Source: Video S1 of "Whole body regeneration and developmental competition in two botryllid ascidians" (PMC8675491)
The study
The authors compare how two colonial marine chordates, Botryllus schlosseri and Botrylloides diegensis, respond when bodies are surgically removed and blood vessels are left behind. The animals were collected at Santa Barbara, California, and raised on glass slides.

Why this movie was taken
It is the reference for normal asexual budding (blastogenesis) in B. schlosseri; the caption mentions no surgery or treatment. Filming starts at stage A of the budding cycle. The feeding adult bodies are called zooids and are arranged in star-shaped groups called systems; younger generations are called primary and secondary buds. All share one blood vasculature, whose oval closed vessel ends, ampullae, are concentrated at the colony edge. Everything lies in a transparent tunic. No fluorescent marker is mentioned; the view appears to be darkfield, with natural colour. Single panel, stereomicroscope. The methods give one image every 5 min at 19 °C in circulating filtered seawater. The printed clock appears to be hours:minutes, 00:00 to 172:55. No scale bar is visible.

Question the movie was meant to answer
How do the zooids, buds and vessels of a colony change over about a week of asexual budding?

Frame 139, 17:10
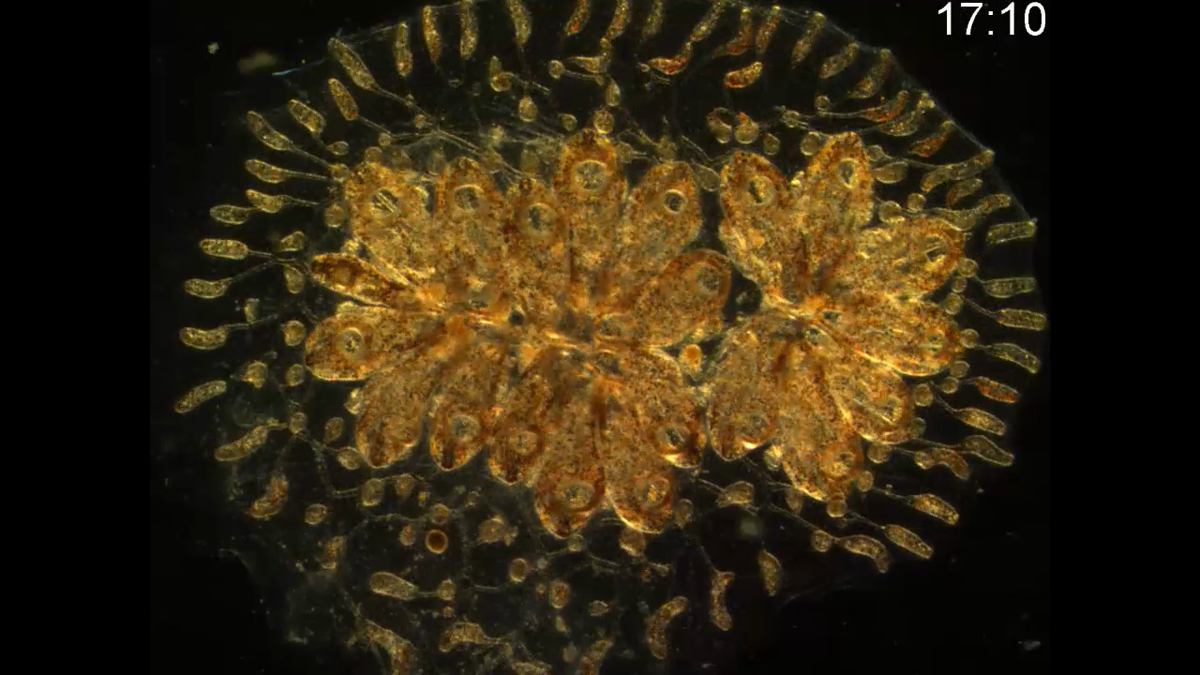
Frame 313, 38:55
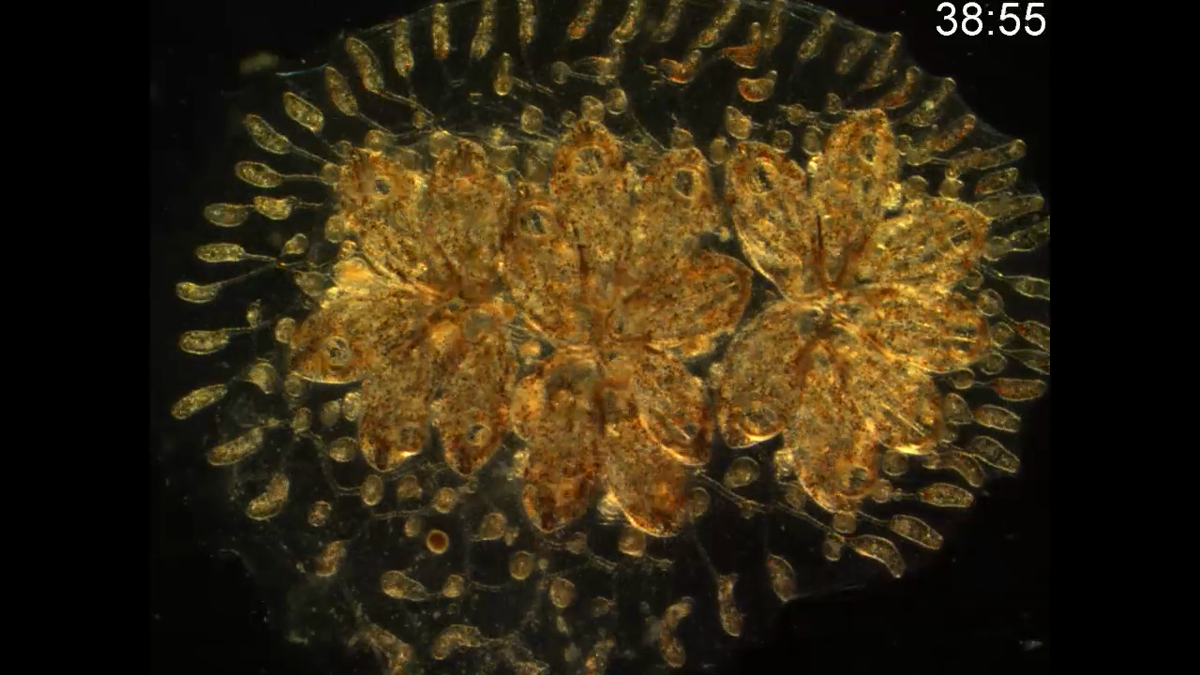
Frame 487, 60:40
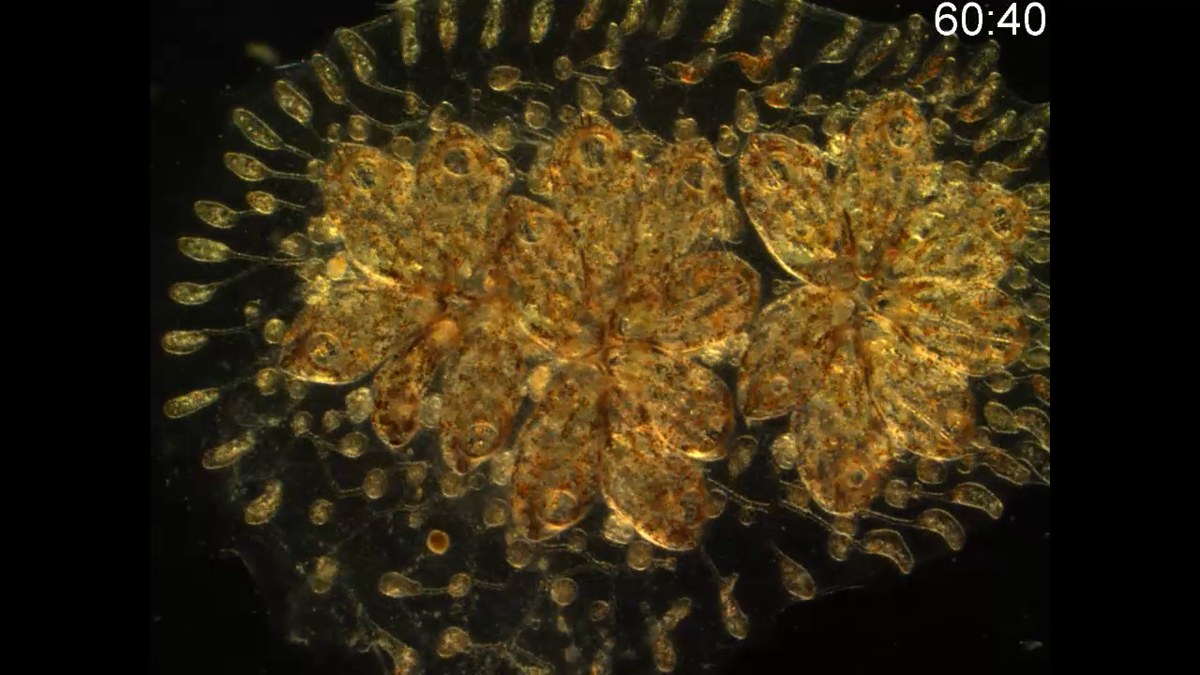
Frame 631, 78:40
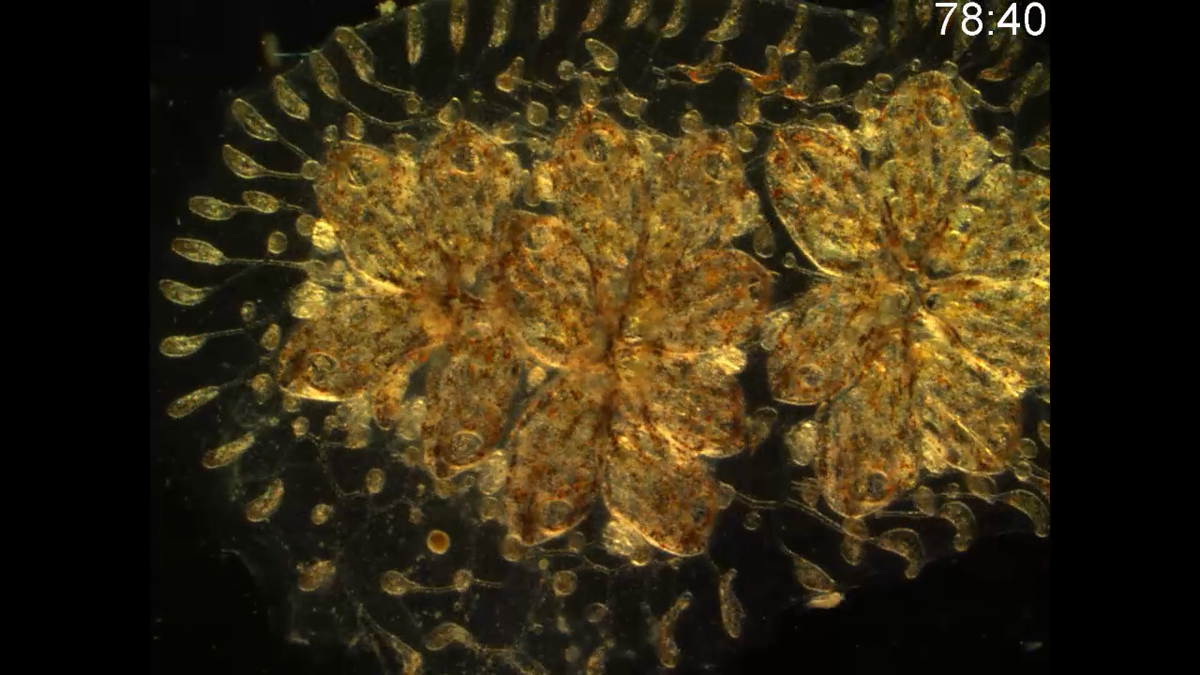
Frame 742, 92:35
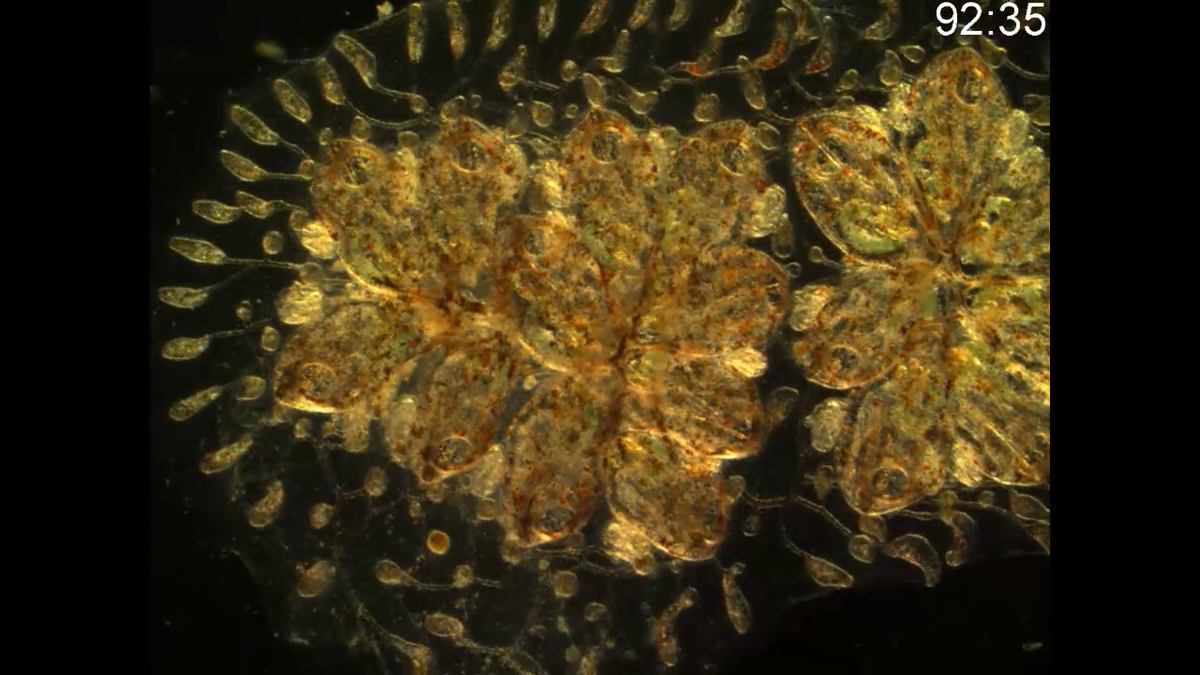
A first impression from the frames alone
Three adults regress days before the scheduled takeover while their neighbours stay plump. Seen: three adults narrow from about 14, 22 and 58 h, never refill and shrink to small remnants. All three lie in the part of the colony that was one large system; I saw none lost in the visible part of the compact system. Known: adults of a generation normally regress together. Inference: crowding, poor blood supply, injury or a weak bud could cause it. In an untreated reference colony this shows that regression can be a local decision, not only a colony-wide one.

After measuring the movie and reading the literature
Three sea-squirt bodies shrank away days early
In one untreated colony whose adult bodies normally die together about once a week, three of about 21 adults shrank to small remnants roughly four to six days before the shared die-off, while the neighbours touching them stayed plump until the scheduled time; why is not known.

What was not tested comes first: no cell-death label, blood flow or feeding can be read from this movie, no second intact colony is available, and my automatic size measurement failed. The loss is seen; its cause is not.

A Botryllus colony replaces its adult bodies about once a week: all adults shrink together and their buds take over. This movie is the paper's reference for that cycle. In it, 3 of about 21 adults disappear days early. The left-edge adult (z1) narrows from about 9-12 h, is a rounded orange mass by 29 h and roughly a tenth of its starting area by 49 h. The lower-flank adult (z2) draws inward from about 8-14 h and is a small remnant by 39-49 h. The lower-left adult (z3) is full until about 52 h, turns narrow and dark red-brown by 59-64 h and is a sliver by 79 h. None refills, unlike brief contractions in healthy neighbours. The other 11 of 14 adults of the same group last until the shared takeover near 154 h.

I infer that weak individuals regressed early. Two of three darken as adults do at takeover and all three end as small orange bodies. Some measurements speak against plain takeover: z1 and z2 take 30 h or more, against about 12 h at takeover here, and z1 rounds up at its outer end instead of drawing to the centre. Siphons often looked filled or faint beforehand, but z3's opened at times. A neighbour growing over z2 may have contributed there.

The first reader's wider reading is only partly supported. Regression was individual in these three bodies, but a local decision cannot be told from failure, earlier injury or crowding. Three of 14 against none of seven does not implicate the large system. New bodies fill 2 of 3 sites, of unknown parentage.

Four other movies show operated tissue, so repetition cannot be tested. The source passages I read describe synchronous takeover. Its Figure S1, all panels viewed, seems to show this colony cropped at z2, with z1 and z3 outside. The nearest paper opened, PMC10093557, says clonal individuals are often not perfectly synchronized in regression. What is left as new is a lead of days rather than hours, in three bodies of one colony. Nine searches found no report of it, but older ageing literature was out of reach. I rate it a real, modest new case of a known kind.

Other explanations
Probabilities below for triggers can overlap.
1) Overgrowth or sliding under a neighbour instead of dying: about 5% for z1 and z3, about 25% as a major contributor for z2. For: z2's right neighbour expands over its position. Against: z1 and z3 shrink in view with dark gaps opening beside them; z2's remnant stays visible and keeps shrinking.
2) Transient contraction: rejected; contractions recover, these never refill.
3) Crowding as the 14-body group splits into two systems: about 35% as a trigger. For: 3 of 3 sit in that group and z2 lies at the split. Against: z1 and z3 are at the free outer edge; counts do not support a group effect (3/14 against 0/7).
4) Injury, fouling or infection before filming: about 30% as a trigger. No wound is visible; no record for this slide was found. Untested.
5) A deliberate local decision by the colony: cannot be told from simple failure of a weak body; about 10%.
6) Focus, drift or splice artefact: under 2%.

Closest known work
Nearest: PMC10093557 (opened by keyword). It says individuals of one colony are often not perfectly synchronized in regression, some more advanced than others. Same: clonal adults regress out of step. Left as new: the size of the lead, days rather than hours (about 98-142 h in 3 of about 21 adults), with neighbours still plump and siphons open.
PMC4006837 (opened by keyword): regression defined as synchronous; siphon closure, then shrinkage. No early individuals in the passages seen.
PMC9720745 (opened by keyword): takeover synchronous in all zooids; contrast.
PMC10053368 (opened by keyword): shared circulation keeps zooids at one stage; control resorption rates; an antibody slows takeover. No early single losses in the passages seen.
PMC13412272 (opened by keyword): systems in poor culture regressed completely; whole systems, not single adults.
PMC8675491 (source, opened by keyword): resorption among buds after surgery.
Older work on colony ageing is recalled only and was not found in nine searches, so a prior report there is possible.

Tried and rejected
Kymographs across each body were hard to read because bodies cross the fixed lines; not relied on. An automatic tip-area and pigment measurement failed for lack of memory; not repeated. The idea that early losses run at the same pace as takeover was narrowed: z3's main collapse takes hours, but z1 and z2 are slower than the ~12 h seen in this movie. The claim that the large system matters was dropped (3/14 against 0/7). Siphon failure as the first step was dropped to a lead because z3's siphon opens at some frames and z1's still shows a ring at frame 73. Parentage of the replacing bodies could not be traced.

